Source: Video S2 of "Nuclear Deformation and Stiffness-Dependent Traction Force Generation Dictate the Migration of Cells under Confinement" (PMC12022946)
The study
The authors print microtunnels with walls of gelatin methacryloyl (GelMA) hydrogel by UV patterning inside a PDMS chip about 20 µm high, load cells, and test how tunnel width and wall stiffness affect migration under confinement.

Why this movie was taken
It compares MDA-MB-231 human breast cancer cells (about 17.5 µm in diameter when unconfined) in tunnels about 5 µm wide and 100 µm long. Imaging is live bright field, with no fluorescent marker. Three separate vertical strips on a black background are labelled 4%, 8% and 16% from left to right. These are GelMA concentrations, with measured wall moduli of about 3.2, 8.3 and 17.8 kPa; gelatin is added to the 4% and 8% gels for cell adhesion. The printed clock runs from 1 to 415 min over 415 frames, about 1 min per frame. There is no scale bar, and it is not stated whether each strip shows exactly the full tunnel length.

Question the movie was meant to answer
How do cells move through a 5 µm tunnel, and does their passage differ with the stiffness of the wall?

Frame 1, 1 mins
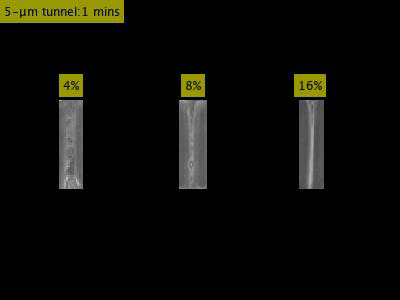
A cancer cell about 17.5 µm across has to fit a slot about 5 µm wide, so to enter it must become a thin slab. If it kept its volume and filled the 20 µm height, it would occupy roughly 28 µm of tunnel. Cytoplasm deforms readily; in other confined-migration work the nucleus, stiffened by lamins and chromatin, is usually the limiting part. MDA-MB-231 cells are mesenchymal and invasive: actin polymerisation extends the front, integrins can grip gelatin-based walls, and myosin II contraction helps bring the nucleus and rear forward. The wall is therefore both foothold and constraint. A 3.2 kPa wall might yield to a squeezing cell, whereas a 17.8 kPa wall should push more of the deformation onto the cell. Adhesion may also differ, since gelatin is added only to the softer two gels.

At the start, the 4% tunnel holds irregular, granular texture along much of its length and a bright-edged structure at its lower end, probably cell material, though no whole cell can be outlined. The 8% tunnel narrows from a funnel and contains a small oval body that could be debris or part of a cell. In the 16% tunnel a dim, split wedge fills about the upper third and gives way to one clean bright line below; a cell may already have pushed its front that far, with the rest of the lumen empty. One frame cannot show whether anything is migrating.

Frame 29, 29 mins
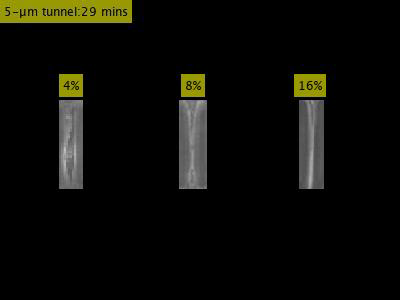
In the softest (4%) tunnel, a cancer cell has pulled itself in from the lower end. The bright-edged structure there at 1 min is the entering cell body: within about 10 min it moved up and left the lower mouth clear. Its front then reached the upper third by about 15 min and slowed while the rear stayed near the entrance, so the cell is drawn out over more than half the strip. This fits front extension, probably actin-driven with grip on the gelatin, and lagging rear retraction; no nucleus is resolved to test whether it causes the delay. The lumen ahead of the cell was already about as wide as the space between the bright flanks, and twice as wide as the bright seams of the other two tunnels, so this tunnel was probably printed wide, and little bulging need be invoked.

The 8% tunnel carries traffic in two stages. The oval body slides toward the lower mouth in the first 10 min, pauses, and by about 25 min has become an arch open toward the exit, as the rear of an earlier cell leaving would look, though a fragment is possible. A small dark body runs down to join it at about 19-28 min. Behind them a thin dark tip reaches just past mid-tunnel, probably the leading protrusion of a second cell.

In the 16% tunnel a cell front is clearly advancing: the boundary between its dim wedge and the clear lumen descends from about two-fifths to half of the strip.

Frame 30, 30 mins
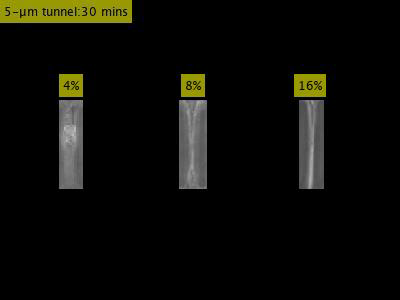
In the softest tunnel, the cancer cell abruptly shortens: the spindle of the previous minute is now a compact, granular body in the upper middle, with the channel behind it smooth and clear. Its front has hardly moved while its rear has jumped forward by about two-fifths of the strip, as expected if the last rear adhesions let go and stored elastic tension plus myosin contraction recoiled the rear onto the anchored front. The spindle had persisted for about 20 min before this, and the other two tunnels do not change in the same minute, so this is not a refresh of the whole picture. Frames missing from the 4% sequence alone could still make the step look faster than it was. In the companion movie of 8 µm tunnels, a cell in the 4% gel likewise turns from spindle to rounded body between consecutive frames.

The cell is less than twice as long as wide, whereas one squeezed to 5 µm should be about five times longer than wide. It is only about a third wider than the channel it has left, so most of its width reflects a wide tunnel, with a modest bulge of the 3.2 kPa wall. Faint texture ahead might be a protrusion.

In the 8% tunnel the arch still sits above the lower mouth and the thin tip behind it holds just past mid-tunnel. The 16% cell's front is about halfway down.

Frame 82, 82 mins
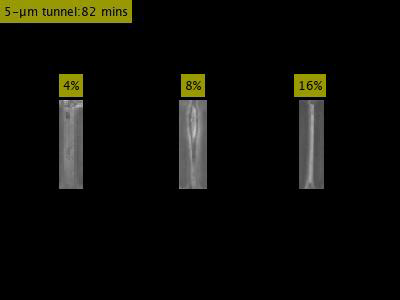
The cancer cell in the softest tunnel completes its passage: its compact body creeps on for about 10 min, widens to a U-shaped rear at the upper end and has left by 58 min, after which the strip is a held frame. Throughout, the channel behind it keeps the width it had ahead of the cell, so the 3.2 kPa wall shows no lasting stretch.

The other two cells travel downward. In the 8% tunnel the earlier arch slips out of the lower mouth by about 38 min. The second cell's thin protrusion keeps advancing from mid-tunnel toward the exit, well before its bulk follows: a rounded body fills the upper mouth at about 55 min and becomes a long spindle by 82 min. The outlines around it stand about twice as far apart as the empty lumen is wide, suggesting the 8.3 kPa gel yields.

In the 16% tunnel the front advances at a similar slow pace, about half a per cent of the strip per minute. The rear leaves the upper mouth at about 50 min, lags until almost 70 min, then sweeps the remaining three-quarters of the strip in about 6 min and is out by 76 min, when this strip too is held. Release of rear adhesions under myosin tension would give such a burst. The cell widens its channel much less than the 8% cell, as expected of a stiff wall. With one cell each, speed does not simply fall with stiffness.

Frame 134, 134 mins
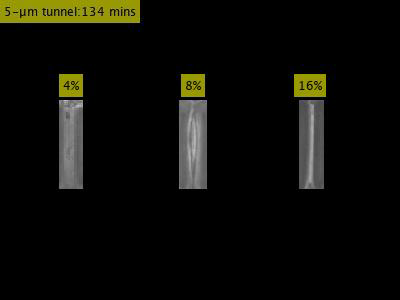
The cancer cell in the 8% tunnel keeps pushing downward, but with front and rear out of step. Its rear slips free of the upper mouth in about a minute near 85 min, a small recoil, and creeps on until about 99 min before hardly moving. Its leading protrusion meanwhile reaches the lower mouth by about 90 min, and the bulk follows more slowly into the lower half. By 134 min the cell is a long spindle occupying nearly the whole strip. A front that keeps gripping and extending while the rear stays anchored would draw a cell out like this; actin-driven extension outpacing myosin-powered retraction is a probable cause. Nuclear resistance is also possible, but no nucleus can be identified.

The wall now adds evidence: its outlines bow around the cell's middle to about twice the width of the empty lumen seen before the cell arrived, and come together behind as well as ahead of it. That local bulge supports an 8.3 kPa gel that yields and springs back, rather than a slot printed too wide.

The 4% and 16% strips are held frames after passage, so only the 8% cell is still informative.

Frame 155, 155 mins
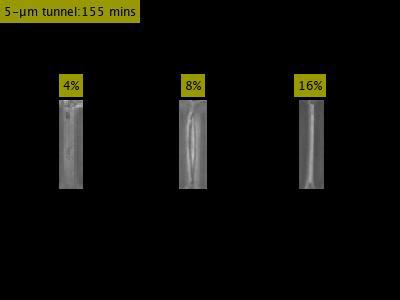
The cancer cell in the 8% tunnel has almost stalled, stretched along most of the strip and making only a slow adjustment at its rear. Between about 137 and 148 min its trailing end becomes a sharper, closed tip and creeps slightly down the tunnel, then barely moves. The protrusion that reached the lower mouth earlier stays there and thickens a little: by 155 min its two outlines stand slightly further apart near the exit.

The cell therefore keeps its length rather than snapping forward. Probably the rear is releasing its grip in small steps while myosin contraction works against adhesion to the gelatin-containing wall and friction along it. A nucleus wedged mid-tunnel could also hold it back, but none can be made out.

The bowed outlines persist around the middle, consistent with a gel held open by sustained pressure. Because the bulge has hardly travelled here, this interval adds nothing on wall recovery, and my earlier "springs back" remains only an inference. The other strips are unchanged.

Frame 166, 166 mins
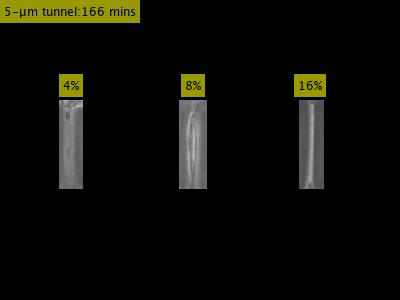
The cancer cell in the 8% tunnel is still held almost in place, and the change in these 11 min is at its rear. The trailing end, a narrow tip running into a thin line toward the upper mouth at 155 min, stays hooked and uneven for most of the interval. By 166 min it is a blunter, closed end, and the line behind it has faded. The cell has probably let go of a thin tail or its last rear adhesions, with myosin contraction rounding the end. That line could instead be the seam of the closed tunnel going slightly out of focus, so detachment is not certain.

Release has not yet produced travel: the rear tip hardly descends and the tapered front stays near the lower mouth. If the tail did detach, it was not the only restraint; friction along the bowed walls or an unseen nucleus may also resist. The bulge persists without moving, so wall recovery remains untested. The 4% and 16% strips are unchanged.

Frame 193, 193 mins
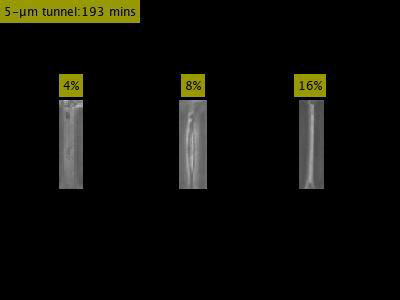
The cancer cell in the 8% tunnel is starting to draw its bulk away from its rear, leaving a thin tail behind. The upper end was fairly broad and closed at 166 min. From about 179 min it narrows, and by 189-193 min it is a slender stalk with a small bright knob at its end, while the wider body begins lower down. Cytoplasm is probably being squeezed forward by myosin contraction while the last rear adhesions hold the tail. The knob could be a retracting tail tip, a bleb or a fragment being left behind. The blunt end at 166 min therefore did not mark a clean release.

At the front, two narrow outlines still run to the lower mouth, so the thin protrusion keeps the hold it gained at the exit about 100 min ago but has not yet filled out.

The outlines draw together where the rear has thinned, modest support for an elastic 8.3 kPa wall closing behind the cell, though cell edge and gel edge are hard to separate. The other strips are unchanged.

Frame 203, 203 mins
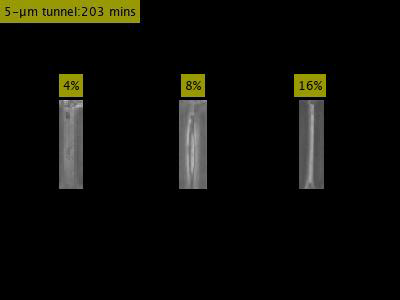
The cancer cell in the 8% tunnel is still anchored at its rear and has made almost no net progress in these 10 min. Its thin tail ends at nearly the same level below the upper mouth, but the bright knob loses its distinct shape and becomes a small hooked tip. A bleb being drawn back into the tail would do this, as would a slight focus change; the knob was not visibly left behind as a fragment. The long bright streak within the wider body begins slightly lower by 203 min, so cytoplasm may still be creeping forward, though the shift is small. Contraction is probably working against persistent rear adhesions and wall friction.

The faint line between the tail and the upper mouth has returned. A shed tail would not reappear, so its fading at 166 min was more likely the closed tunnel's seam drifting in focus than detachment.

The bowed outlines persist around the body, and the other strips are unchanged.

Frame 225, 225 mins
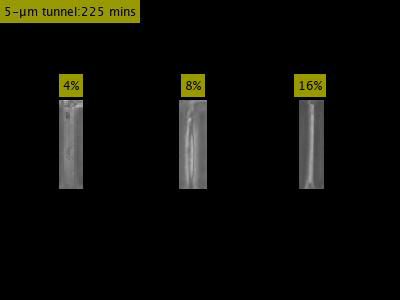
The cancer cell in the 8% tunnel is moving its bulk toward the exit again, slowly, while its rear follows in small steps. The tail tip contracts from a hook into a compact bright point by about 218 min and sits only slightly further down the tunnel at 225 min. The larger change is ahead: at 203 min the body's outlines pinched together well above the lower mouth, whereas by 225 min they stay apart almost to it. Cytoplasm has probably been pushed into the thin front protrusion by myosin contraction at the rear, while adhesions near the exit hold the gain. A nucleus may be moving too, but none is resolved.

The widest part of the bowed outlines has shifted downward with the body, and only a faint seam lies behind the tail. This modestly strengthens the case for an 8.3 kPa wall that opens locally and closes again, although cell and gel edges still cannot be separated. The other strips are unchanged.

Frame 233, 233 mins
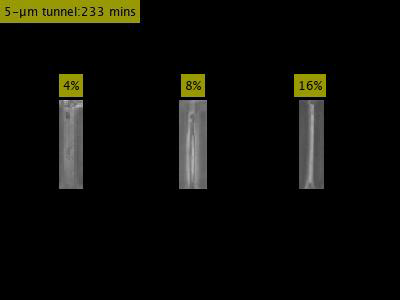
The cancer cell in the 8% tunnel is still held at its rear, and these 8 min bring almost no net advance. The compact tail tip of 225 min gives way within a minute or so to a hooked end, which by 229-233 min is a small rounded knob with a dark centre. This end lies no further down the tunnel than the earlier bright point, so the slight rear step I reported at 225 min was probably a change in tip shape or focus. A small bleb or a tail curling under contraction could make such a knob; it resembles the one at 193 min, suggesting that the rear repeatedly reshapes without letting go.

Ahead of the tail, the body's outlines are straighter and stay separate to the lower mouth, so the cell keeps its forward extension. Actomyosin tension is probably still balanced by rear adhesion and wall friction. Wall recovery gains no new test, and the other strips are unchanged.

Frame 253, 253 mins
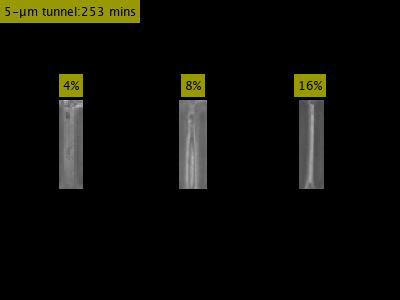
The cancer cell in the 8% tunnel is again drawing its bulk away from its anchored rear. The small knob stays at the same level throughout. At 233-236 min the body's outlines still run almost up to it, but from about 240 min a narrow neck forms below it. By 253 min the neck looks beaded, and the body starts further down as a tapered shoulder. Myosin contraction is probably pressing cytoplasm forward while the last adhesions hold the tail tip. Beading is common in thin membrane tails under tension, so the knob could yet be left behind, but no break is visible.

The long bright streak within the body also begins lower, and the outlines near the exit stand slightly further apart, both consistent with bulk moving toward the front. The converging outlines above the shoulder suggest the 8.3 kPa wall is closing as the cell thins, although they may be the cell's own edges. The other strips are unchanged.

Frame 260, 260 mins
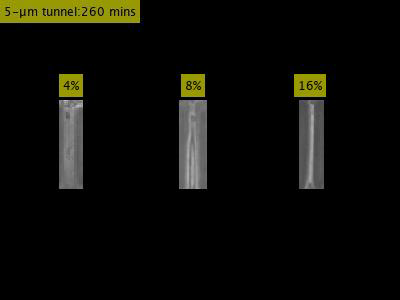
The cancer cell in the 8% tunnel remains tethered by its tail, with no clear advance in these 7 min. Its rear end stays at the same level below the upper mouth but keeps changing shape: the small knob becomes a wider, hooked end with its dark centre toward one side, and by 260 min its rim is fainter. A small bleb filling and flattening, or a tail tip curling under tension, would probably do this, though slight focus drift could contribute.

The neck below loses its beads within the first few minutes and now runs smoothly into the body's outline. The beading at 253 min was therefore brief, and weak evidence that the tail was about to break.

The tapered shoulder and the separated outlines near the exit hold their positions, so the cell keeps its earlier forward shift of bulk. Contraction is probably still balanced by rear adhesion and wall friction. Wall recovery gains no new test, and the other strips are unchanged.

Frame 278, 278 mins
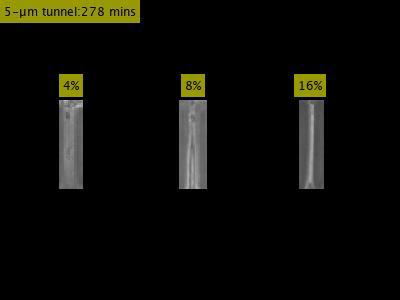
The cancer cell in the 8% tunnel is thinning behind its shoulder while its rear end stays put, so its bulk is probably still draining slowly toward the exit. The body's outlines, which widened fairly abruptly below the neck at 260 min, diverge more gradually from about 269-272 min. By 278 min they lie slightly closer together, and the dark wedge between them starts a little lower. Myosin contraction pressing cytoplasm forward would do this, and the narrowing is consistent with the 8.3 kPa wall relaxing inward as the cell empties; the shift is small, and focus could contribute.

The rear knob alternates between ring and hook without moving along the tunnel. It has held roughly this level since about 193 min, so my reading of a live, adhering tail tip is less secure: a membrane remnant or trapped debris could also sit there, its shape flickering with focus. No break from the neck is visible. The other strips are unchanged.

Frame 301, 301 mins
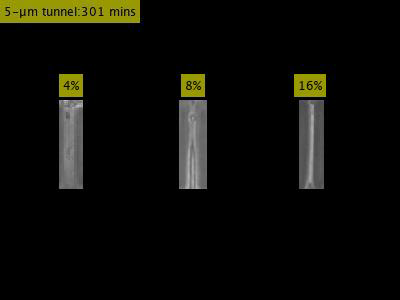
The cancer cell in the 8% tunnel has stalled again: over these 23 min its shoulder and the dark wedge inside its outlines stay at almost the same level, so the slow drainage of bulk toward the exit that I suggested at 278 min does not clearly continue. The outlines near the exit also remain apart, so the cell keeps its forward extension without sliding back.

The only lasting change is in the rear knob. Its dark centre gives way to a small bright point by about 289 min, which then persists inside a faint ring at the same level. Cytoplasm or membrane rounding into a compact, refractile bead could do this, as could a trapped particle or a modest focus shift. The neck below shows no break, so the knob may still tether the cell, but its fixed position for more than 100 min also fits an inert remnant. Wall recovery gains no new test, and the other strips are unchanged.

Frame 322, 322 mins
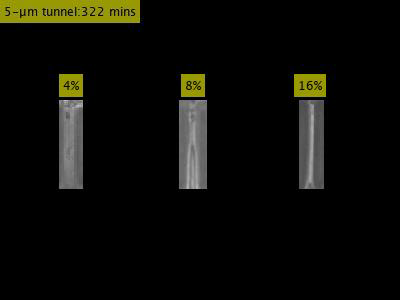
The cancer cell in the 8% tunnel is still stalled, with its remaining activity, if it is activity, confined to the rear. The compact bright point in the knob disappears by about 311 min, leaving a dark-centred oval that breaks up into an irregular, fainter patch by 322 min, at the same level below the upper mouth. A small bleb or tail tip losing its rounded shape could do this, but so could membrane debris drifting through focus, and the fixed position does not separate them.

The neck below now looks more like a single line, and the outlines part more distinctly at the shoulder. The tail has perhaps thinned a little further under myosin contraction, with the 8.3 kPa wall closing around it, although focus could contribute. The shoulder itself barely moves and the outlines near the exit stay apart, so any forward shift of cytoplasm is slight and the cell neither leaves nor slides back. The other strips are unchanged.

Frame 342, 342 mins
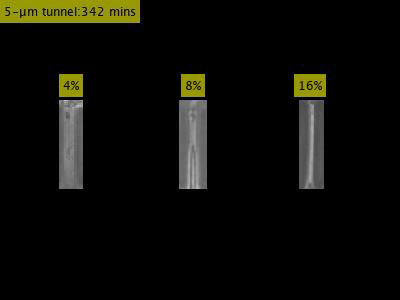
The cancer cell in the 8% tunnel is still stalled, but the boundary between its wider body and the segment behind it has become sharper. The outlines that tapered together above the shoulder at 322 min give way, mostly between 329 and 332 min, to a bright column of nearly even width that ends abruptly at the dark wedge. Lower down, the outlines are straighter and slightly closer together, so the body has probably slimmed as a little cytoplasm moved toward the exit under myosin contraction. The wedge itself has barely descended.

The even column now resembles the clear lumen of the 16% tunnel. What I called a neck or tail may therefore be largely empty channel, with the 8.3 kPa wall closed back behind the cell and the true rear at the shoulder; a flattened tail or a focus change could look similar. The knob still flickers between hook and ring without moving, which fits an inert remnant at least as well as a tether. The other strips are unchanged.

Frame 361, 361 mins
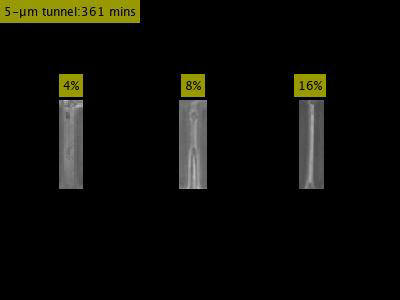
The cancer cell in the 8% tunnel is probably creeping toward the exit again, with its rear rounding off. The dark wedge at its shoulder stays level until about 348 min, then settles slightly lower, a small but lasting shift. By 361 min the outlines that met there in a sharp point close over it as a rounded arch. Myosin-driven cortical tension pulling in a released rear would produce such an end, and it recalls the U-shaped rear of the departing 4% cell. This strengthens the reading that the shoulder is the true rear, though a focus change could also soften the point.

The column behind it has become slightly narrower and remains continuous, consistent with the 8.3 kPa wall closing in the cell's wake, or with a last thin membrane tether. The knob forms a more complete ring from about 358 min at its old level, so it is not following the cell, as expected of a remnant. The other strips are unchanged.

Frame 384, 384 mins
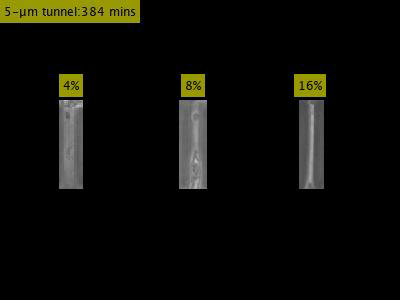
The cancer cell in the 8% tunnel is reorganising its rear and losing its smooth, drawn-out form. From about 365 min the long bright streak inside it breaks up; by 384 min a shorter, granular bulge with a bright spot near its rear sits above a narrowing and the flared lower mouth. Myosin contraction may be bunching the contents of a released rear, perhaps with part of the cell already through the exit. Blebbing or the start of death could look similar, as could defocus in part. The rear moves down only slightly, so this is reshaping more than travel.

A small dark body appears just below the knob by about 370 min, moves slowly down, then faster, to the cell's rear by 380 min and is no longer separate at 384 min. A tail swelling being reeled in would do this, so my "largely empty channel" may have held a thin tether. A similar dark body ran down this tunnel at 19-28 min, before this cell's bulk had entered, so drifting debris is about as likely. The knob stays put, favouring a remnant. The other strips are unchanged.

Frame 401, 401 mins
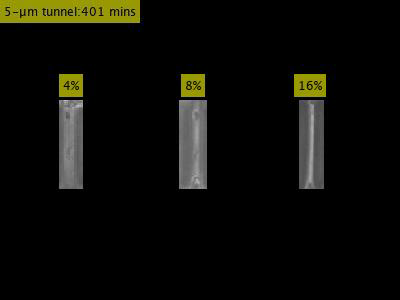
The cancer cell in the 8% tunnel is finally releasing, and its rear sweeps down to the lower mouth. The granular bulge of 384 min rounds into a compact, arched end with a bright spot by about 390 min and advances steadily, then covers a similar distance in just a few minutes after 395 min. By 401 min only a small arch remains at the exit. Loss of the last rear adhesions would let myosin contraction pull the rear in this quickly, helped by a front already outside, where there is room to spread. A nucleus clearing the exit could also end the hold, but none is resolved. Directed travel makes the death I considered at 384 min less likely.

Where the bulge sat, a narrow, nearly even channel now follows the rear, the best evidence yet that the 8.3 kPa wall springs back, though a faint kink may be residue. The knob stays behind, so it was a remnant or debris rather than the cell's rear. The other strips are unchanged.

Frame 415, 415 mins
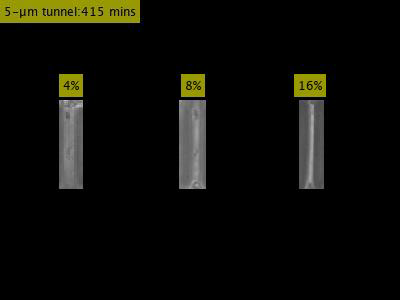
The cancer cell in the 8% tunnel has all but completed its passage, but its rear slows at the exit. The arch that swept down before 401 min settles only slightly further into the flared mouth, and by 415 min it is a small, smooth, rounded cap. With most of the cell probably outside, contraction may have little left to pull in, and the rear may still be adhering at the lip; the emerged part lies beyond view.

Behind it the channel stays narrow and nearly even, so the closure seen at 401 min lasts, supporting elastic recovery of the 8.3 kPa wall. The small kink midway and the knob near the upper mouth both stay put, consistent with residue, or a wall irregularity at the kink.

The 4% and 16% strips are unchanged. These single cells show passage taking far longer at 8% than at either softer or stiffer walls, but cell size, nucleus, adhesion and actual tunnel width could each contribute, so no stiffness trend can be drawn.

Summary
A cancer cell crosses a narrow slot by extending a thin front, gripping the wall, squeezing its body through and finally releasing its rear. Actin extension, integrin grip and myosin contraction probably drive these steps, but no molecule or nucleus is resolved. In the 4% tunnel a cell enters from below, stretches into a spindle, then abruptly shortens at 30 min as its rear jumps to its front; it has left by 58 min. In the 16% tunnel a cell front, already inside at 1 min, advances slowly; the rear lags until almost 70 min, then sweeps through in about 6 min and is out by 76 min. The 8% tunnel first releases what may be an earlier cell's rear (by 38 min). A second cell's protrusion reaches the exit by about 90 min, but its bulk creeps forward until about 280 min, stalls, bunches up by 384 min, and its rear sweeps to the exit by 401 min, leaving a small cap at 415 min. The 4% and 16% strips are held frames after passage.

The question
The movie answers how cells pass clearly in outline, and the stiffness question only partly. Cells pass by elongating first and releasing the rear late: the 4% shortening (29-30 min), the 16% burst (70-76 min) and the 8% spindle and final sweep (134, 384-401 min) show this best. Passage is far slower at 8% than at either softer or stiffer walls. The 8% and 16% fronts advance at similar rates, about half a per cent of the strip per minute, so the delay lies in bringing the body and rear through, not in extending the front. One cell each, gelatin only in the softer gels and a 4% lumen about twice as wide as the others mean that this movie alone cannot make stiffness the cause. The authors do report a biphasic dwell time with modulus, and in their 8 µm companion movie the 8% cell is again the slowest of the three.

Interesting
1. The 8% outlines open to about twice the empty lumen around the cell and close behind it to nearly the original width; the 16% channel widens much less. The cell may push an elastic gel aside, and an intermediate wall could hold it worst: soft enough to bulge, stiff enough to squeeze. Moderately sure of the opening, because cell and gel edges overlap; the holding effect is a guess. Beads in the gel plus a membrane dye would separate them.

2. Rear release comes as a burst in all three tunnels. Loss of adhesions or a nucleus passing could set the threshold; in compliant hydrogel channels MDA-MB-231 cells combine front pulling with contractile pushing from the rear (PMC11338266). The timing is clear, the cause is not, and missing frames could exaggerate the 4% step. Label nucleus and paxillin, then compare myosin inhibition, lamin A knockdown and gels without added gelatin.

3. A knob stays near the 8% entrance after the rear leaves (415 min). It could be shed membrane, perhaps migrasome-like, or mere debris. Low confidence: small bodies moved through this tunnel in the first 38 min too. Membrane and tetraspanin labels, with cell-free tunnels as controls, would tell.

